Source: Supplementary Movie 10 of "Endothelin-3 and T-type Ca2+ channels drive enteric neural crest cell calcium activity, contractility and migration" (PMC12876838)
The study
The authors image calcium in mouse enteric neural crest cells (ENCCs), the embryonic cells that colonise the gut and form its nervous system. They test which signals and ion channels affect calcium activity, and how calcium activity relates to migration and to mechanical behaviour.

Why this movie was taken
It is a high-magnification view from a 2D migration assay. A midgut explant from an E11.5 mouse embryo expressing the calcium reporter GCaMP6f in neural crest cells was held under agarose on a polymer coverslip. It was cultured for one day in medium with GDNF (10 ng/mL), and ENCCs migrated out onto the coverslip. No drug is mentioned for this movie. Greyscale is GCaMP fluorescence, brighter when intracellular calcium rises; in this assay nuclei appear as dark spots within brighter cytoplasm. Single panel, x60 objective, 1 frame per second; the printed clock reads 299 s at the end. Scale bar 10 µm. The opening frames are a text title card, not data.

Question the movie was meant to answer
How do calcium signal, cell shape and contact with the substrate behave over time in ENCCs, and are they related?

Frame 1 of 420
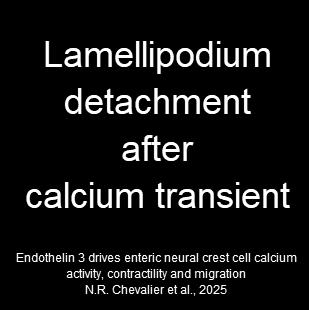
Enteric neural crest cells migrate along the embryonic gut and later form its neurons and glia. Here they have left an E11.5 midgut explant and are crawling under agarose on a coverslip, with GDNF, which in other work attracts these cells and supports their survival through the receptor RET. A crawling crest cell pushes out a lamellipodium by actin polymerisation, anchors it through adhesions, and pulls on those adhesions with actomyosin.

Calcium could link signalling to this machinery. In many cells, calcium released from stores or entering through channels activates calmodulin and myosin light chain kinase, raising contractility; it can also activate calpain, which cleaves adhesion proteins. A transient could therefore make a protrusion pull harder, lose its grip, or both. GCaMP6f reports the calcium rise, and its cytoplasmic signal also outlines the cell, so timing and shape can be compared. It does not show myosin force or adhesions directly.

No cell is visible yet, so resting calcium, shape and attachment are unknown. This title card states the authors' interpretation, that a lamellipodium detaches after a calcium transient. The test is whether retraction repeatedly follows a transient in the same cell, or whether protrusions also retract without one.

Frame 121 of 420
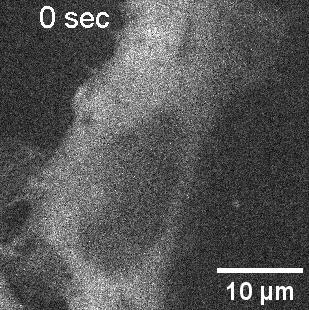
The enteric neural crest cell appears to be near resting calcium. GCaMP6f, which is dim when little calcium is bound, gives a modest, even signal, clearly above the empty substrate but with no sharply bright region to suggest a transient in progress. It fades over the large oval nucleus, probably because this reporter is mostly kept out of it. The stronger signal beyond one end of the nucleus could mean thicker cytoplasm or an overlapping neighbour as easily as higher calcium, so only change over time within one place will be informative.

The cell is spread and elongated, which suggests that adhesions are holding it against the substrate. Along one flank it has a small bulge and, farther along, faint thin extensions with dark gaps between them, reaching toward neighbouring cell material. On the opposite side a broad dim sheet lies beside the bright cytoplasm, either a thin lamella of this cell or part of a neighbour. These are candidate lamellipodia or cell-cell contacts. This first data frame sets the baseline; it cannot yet show whether any edge is advancing, pulling or detaching.

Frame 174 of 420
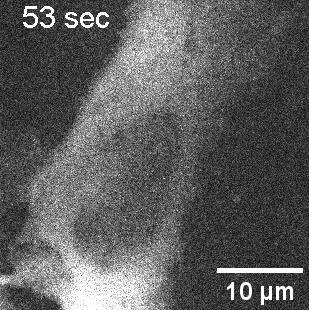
A calcium transient fires in the cytoplasm abutting one end of the nucleus, and it probably belongs to an overlapping neighbour. GCaMP6f there leaves baseline at 46 to 47 s, peaks at about 51 s and is already slipping by 53 s. The thin process and sheet leaving that end rise with it, so they share this cytoplasm. The signal stops at the nuclear border, and the cytoplasm on the other side of the nucleus and at the pointed corner hardly changes. A wave spreading through one cell should have reached them within these seconds, so a separate cell is the better reading, although a local event in one cell is possible. Calcium probably enters through channels or is released from stores; the signal does not say which.

The flank of the main cell changed shape before this. Its small bulge flattened between about 9 and 18 s at resting calcium, so a minor protrusion can withdraw without a visible transient, perhaps through ordinary actin turnover. The small pointed corner, still present at 44 to 47 s, is rounded by about 52 s, too close to the onset to order the two events. Broad detachment is not evident.

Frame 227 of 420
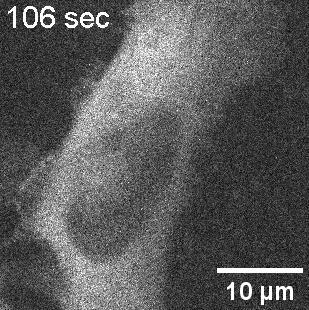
The calcium transient beyond the nucleus was brief and has ended: GCaMP6f there falls by half about 7 s after the peak and is back to baseline by about 63 s. Calcium was probably pumped back into stores by SERCA and out across the plasma membrane. No comparable rise appears past the nucleus, so the event stayed with that cytoplasm, probably a neighbour's.

Afterwards the process and sheet leaving that end fade below their level before the transient, by about 84 to 96 s, while the cytoplasm they came from has settled at baseline. That is more than calcium dimming, so this thin edge has probably withdrawn or thinned, slowly and without a snap.

In the main cell, GCaMP6f creeps up from about 65 to 70 s in the broad cytoplasm, from slow calcium entry or from thickening. Its rounded flank becomes an angular corner by about 71 s, which fits cortical tension or a held attachment, but neither is measured. By about 92 to 106 s, faint thin membrane reaches 2 to 3 µm beyond the flank and also fringes the corner, probably new lamellipodia built without a transient. The cell body remains spread, with no broad detachment.

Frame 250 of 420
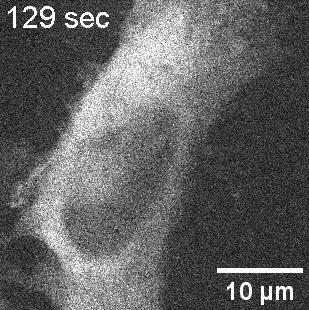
Calcium is climbing in the enteric neural crest cell, gradually at first and then faster. GCaMP6f keeps up the slow creep already under way in the broad cytoplasm, with no clear step until about 127 s, then accelerates through 129 s. The gain is strongest in the broad cytoplasm on the side of the nucleus away from the angular corner and weaker around the corner. The final acceleration also appears in the dim sheet beside the bright cytoplasm but not in the material past the far end. Slow channel entry or store release may be building toward a full transient. Thickening cytoplasm could explain part of the slow creep, but not an acceleration within seconds.

The thin protrusions move before that acceleration. On the flank, the faint lamellipodium looks fuller from 110 to 118 s, then narrows by 121 to 125 s. Near the corner, the thin margin bends into a loop by 114 s and gathers into a brighter fold by 129 s, probably a ruffle, in which poorly anchored membrane lifts and folds back. These small withdrawals therefore do not need a strong transient first; a role for the slow rise remains possible.

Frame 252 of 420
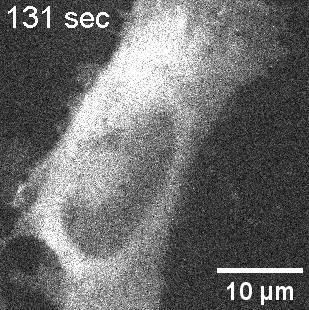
The slow calcium build-up has turned into a full transient in the enteric neural crest cell. GCaMP6f gains modestly from 129 to 130 s, then jumps by 131 s, approaching saturation in the broad cytoplasm beyond the nucleus. That acceleration fits regenerative release, in which calcium sensitises IP3 or ryanodine receptors to release more, though opening plasma-membrane channels could do the same.

This time the rise reaches both sides of the nucleus: the rim beside the angular corner brightens over the same two seconds, which favours one cell responding as a whole, unlike the first transient. Thicker cytoplasm may explain part of the stronger gain beyond the nucleus, so the gradient does not locate the origin.

Shape lags behind. The flank and corner hold their positions, and the folded margin near the corner stays small and ruffled, so no detachment accompanies the upstroke. Any calcium-driven contraction or adhesion loss would have to follow, and the coming seconds can test that.

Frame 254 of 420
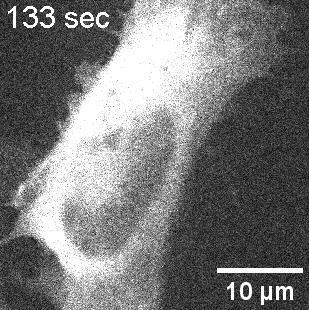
The enteric neural crest cell is still driving calcium up, so entry or release continues to outpace the pumps. From 131 to 133 s, GCaMP6f climbs each second until much of the cytoplasm beyond the nucleus and the rim at the angular corner clip to white, which hides the true peak there. Signal also grows over part of the nucleus, probably from cytoplasm above or below it.

The dim sheet beside the bright cytoplasm rises second by second with the rest. It shared little in the event at 51 s, so it is probably this cell's own thin lamella, dim because it holds little cytoplasm, and calcium has reached it within about a second of the cell body. The material past the far end of the nucleus gains only a few per cent, which overlap or haze from the bright cell could explain. It is probably a neighbour that is not sharing this transient.

Thin membrane along the flank is easier to see, partly because its reporter is brighter, so growth cannot yet be separated from brightening. The fold near the corner persists, and the corner and its fine tether hold, so no detachment has occurred two to three seconds into the upstroke.

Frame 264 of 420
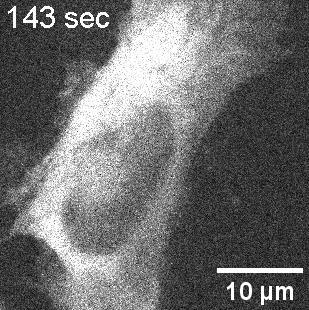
Calcium peaked in the enteric neural crest cell at about 135 to 136 s and is now being cleared. GCaMP6f falls from 137 s on both sides of the nucleus, pauses or rebounds slightly at 141 to 142 s, and is lower again at 143 s, so pumps and exchangers now outpace entry and release, perhaps with a small late release on the way down. Calcium is still above its pre-transient level. GCaMP6f itself slows the visible decay: in HEK cells given ATP, its signal halved in about 9 s where a faster variant took about 2 s (PMC5138832).

The dim sheet beside the bright cytoplasm peaks and fades together with the cell body, including the pause, which strengthens the case that it is a lamella of this cell. Material past the far end makes only a small rise, in time with the main cell and not after it. That fits overlap with the bright cell better than a delayed spread.

The edges show no detachment. The sheet's free edge holds, the fold near the corner loosens into a more diffuse margin, and the flank lamellipodium reaches farther out, probably through continued actin assembly. The corner keeps its position, so any loss of grip must come later than about 12 s after the upstroke.

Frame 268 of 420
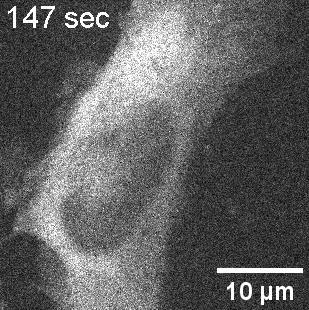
The enteric neural crest cell keeps clearing calcium, with no sign of a second release. GCaMP6f falls second by second from 143 to 147 s, in the broad cytoplasm beyond the nucleus, in the rim at the angular corner, in the dim lamella on the opposite side and over the nucleus. The once-clipped cytoplasm now shows graded signal, yet remains the brightest region, so recovery is incomplete. Decay over more than 10 s, against an upstroke of a few seconds, fits fast release followed by slower pumping, plus some reporter lag.

The material past the far end of the nucleus slips only slightly, because it had risen only slightly. It shows no prolonged response of its own, which fits a neighbour at rest.

The flank lamellipodium and the diffuse margin near the corner look fainter, but they dim along with the cell, so this is not evidence of retraction. The corner and flank outline stay in place: about 16 s after the upstroke, calcium has fallen substantially without visible detachment.

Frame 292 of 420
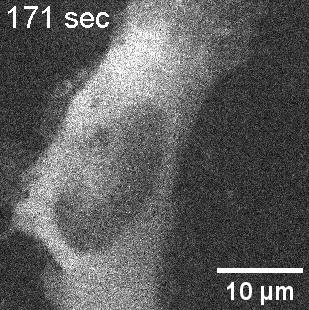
The enteric neural crest cell withdraws thin edges after the calcium transient, and in the last two seconds its lamella opposite the flank starts to let go. GCaMP6f is back near its pre-transient level by about 150 s and stays there. The flank lamellipodium, which still reaches about 4 µm at 152 to 158 s and so really did grow since before the transient, turns ragged by 159 s, folds into a ruffle by about 163 to 167 s and reaches only about 2 µm near its original position by 170 s.

The opposite lamella creeps in by less than about a micrometre between 141 and 155 s and then holds. From about 169 s its free edge moves in sharply, covering 2 to 3 µm at its widest part by 171 s. The cell body edges up to about a micrometre toward the flank, and the pointed corner becomes blunter and fuller. Contractile pulling on a weakened attachment would explain this.

Flank folding about 25 s after the peak and lamellar release at about 34 s are compatible with calcium-triggered detachment, but earlier withdrawals at low calcium keep coincidence possible.

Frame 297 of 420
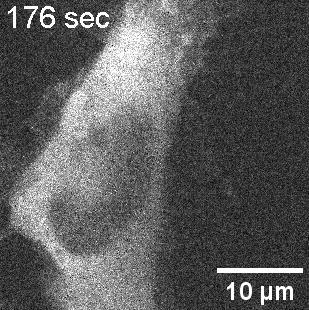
The enteric neural crest cell loses grip along the lamella opposite the flank, the clearest detachment so far. Its free edge is already recoiling at 171 s, after starting at about 169 to 170 s. It moves in by up to about 1.4 µm in the next second while turning wrinkled and streaky, then slows to a few tenths of a micrometre per second by 176 s. The total recoil is then about 4 to 6 µm, largest where the lamella was widest. Fast recoil that decelerates fits a stretched lamella whose adhesions failed, letting stored actomyosin tension relax; slow actin disassembly would not give such a jump.

The flank edge of the cell body shifts 1 to 1.5 µm toward the flank over the same seconds, and the angular corner bulges outward. This movement confirms that the lamella is mechanically part of this cell. On the flank, thin membrane spreads outward again, so adhesion loss on one side coincides with protrusion on the other.

GCaMP6f shows no new upstroke, so the release begins about 34 s after the peak. Calcium might have weakened adhesions or raised tension beforehand, but one delayed event cannot show that it did.

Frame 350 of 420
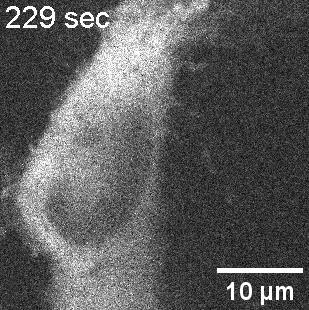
The cell behind this one fires its own calcium transient, while the main enteric neural crest cell shows no clear response. GCaMP6f in the material past the far end of the nucleus leaves baseline at 181 s, nearly saturates at 184 to 186 s, stops sharply at the nuclear border, and is back near baseline by about 196 s. The broad cytoplasm and corner do not rise with it, so calcium is not passing freely between the two cells. This identifies that material as a neighbour and makes the similar transient at 51 s its activity too. The neighbour's visible edges do not recoil in the 44 s after this peak, so a transient is not always followed by a snap, although only part of that cell is in view.

The main cell's released lamella relaxes inward by about another micrometre by 200 s and then stops. Meanwhile the cell keeps remodelling at low calcium. Its flank lamellipodium folds into a bright ruffle by about 188 to 202 s, shrinks to a small blob and is largely absorbed by 229 s. The angular corner rounds between about 185 and 211 s, probably as an attachment yields and cortical tension smooths the edge. Near the other end, a thin sheet spreads, then folds by 220 to 229 s. Protrusions thus cycle without a large transient in their own cell each time.

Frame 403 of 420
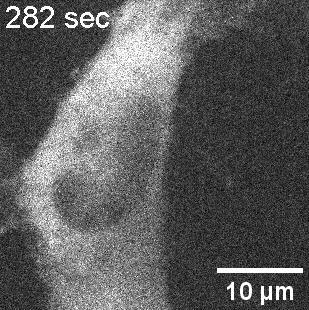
The enteric neural crest cell keeps moving and reshaping at low calcium. The end of its nucleus that faces the neighbour draws back by about 1.7 µm toward the broad cytoplasm, while a dark, vacuole-like spot near the nucleus's other end hardly moves, so the nucleus is probably shortening or tilting more than travelling. GCaMP6f drifts up only slightly throughout, with no transient. Steady actomyosin tension and actin assembly probably suffice for this slow movement.

The angular corner, rounded at 229 s, is drawn to a sharp point by 256 s and blunts again by 273 to 282 s, as if an attachment held while the cell body pulled away, then yielded or was remodelled. The edge that snapped inward earlier has moved outward by about half a micrometre and become smooth, which fits limited re-spreading and perhaps new adhesions; most of the lost lamella is not rebuilt. Short flank protrusions come and go.

Behind the corner, thin membrane, probably the neighbour's, spreads into the gap. Detachment may therefore follow a transient, but attachment changes also occur here long after calcium has settled.

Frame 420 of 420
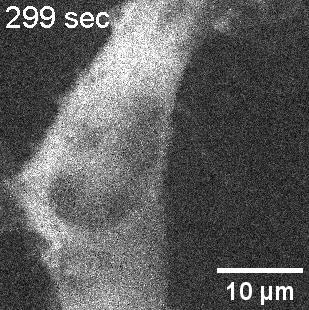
The enteric neural crest cell ends the movie still remodelling at low calcium: GCaMP6f shows no new transient, yet the blunted angular corner is pulled back to a point by about 290 s and stays sharp to 299 s. Steady actomyosin tension on a renewed or surviving attachment would explain this. Just behind the corner, thin membrane gathers into a bright fold from about 288 s while the neighbour's margin draws in by a little under a micrometre, probably a ruffle at their border. Near the other end, another thin sheet folds into a small bright tuft by 294 to 299 s. The edge that recoiled from 169 s remains smooth, but the wide lamella it lost has not regrown.

Across the movie, this cell has one unmistakable full transient and one clear abrupt detachment, starting about 34 s after its peak. That order is compatible with calcium promoting contraction or adhesion loss, but a single pair cannot establish cause. Repeated folding and reshaping at low calcium show that a large transient is not required for every withdrawal.

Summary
Crawling enteric neural crest cells extend thin lamellae by actin assembly, anchor them through adhesions and pull with actomyosin. Calcium can raise contractility or weaken adhesions; here GCaMP6f reports calcium, while force and adhesions are inferred from shape. A neighbour behind the main cell fired at 47 s, peaked at 51 s and was back to baseline by about 63 s; its thin edge then faded slowly. In the main cell, the signal crept up from about 65 to 70 s, accelerated at 127 to 130 s, surged through the cell body and its thin lamella together, peaked at 135 to 136 s and was back near its earlier level by about 150 s. The flank lamellipodium lengthened to about 4 µm, then folded at 159 to 170 s. The opposite lamella crept in by less than a micrometre, held, then from 169 to 170 s recoiled 4 to 6 µm by 176 s as the cell body shifted toward the flank. The neighbour fired alone again, peaking at 184 to 186 s, with no visible recoil. The main cell then kept remodelling without another large transient: flank protrusions came and went, its corner blunted and sharpened, and the released edge became smooth but regained only about half a micrometre by 299 s.

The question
Partly answered. One full transient (130 to 150 s) was followed by one abrupt lamellar detachment, starting about 34 s after the peak, in the same cell. That order supports the title card's "detachment after calcium transient" as a sequence. It does not establish cause: there is one pair, no perturbation, and no label for adhesions or myosin. Small edges also withdrew before the surge (9 to 18 s, 118 to 125 s) and long after it (220 to 299 s), so a large transient is not needed for every withdrawal. The neighbour's second transient was not followed by a visible recoil, so one need not lead to the other, though that cell is only partly in view. Substrate contact is inferred from edge recoil, and dimming or focus change can mimic loss of thin membrane.

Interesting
First, detachment lagged the peak by about 34 s, then recoiled fast and slowed. This could mean stored tension finally broke adhesions weakened over tens of seconds, for example by calpain, whose activity and effect on adhesion depend on calcium entry in breast cancer cells (PMC8700618), or simply coincidence. The recoil is clear, the mechanism a guess. Repeated uncaging of calcium with paxillin imaging and traction force microscopy, with and without calpain or myosin inhibitors, would test it.

Second, adjacent cells fired separately: the neighbour's signals at 51 and 185 s stopped at the border, and the neighbour changed little when the main cell surged. This suggests little direct calcium exchange at those moments. I am fairly confident, although cell borders are unlabelled and overlap. Membrane labelling, uncaging in one cell and dye transfer would test coupling.

Third, the signal crept up for about a minute before surging, perhaps slow entry or store leak reaching a release threshold. The creep could also be thickening cytoplasm, because the broad cytoplasm returned to the raised level after the transient and not to its starting one. A calcium-insensitive reporter alongside GCaMP6f would separate the two; removing external calcium, emptying stores with thapsigargin, or blocking IP3 receptors would then find the source.

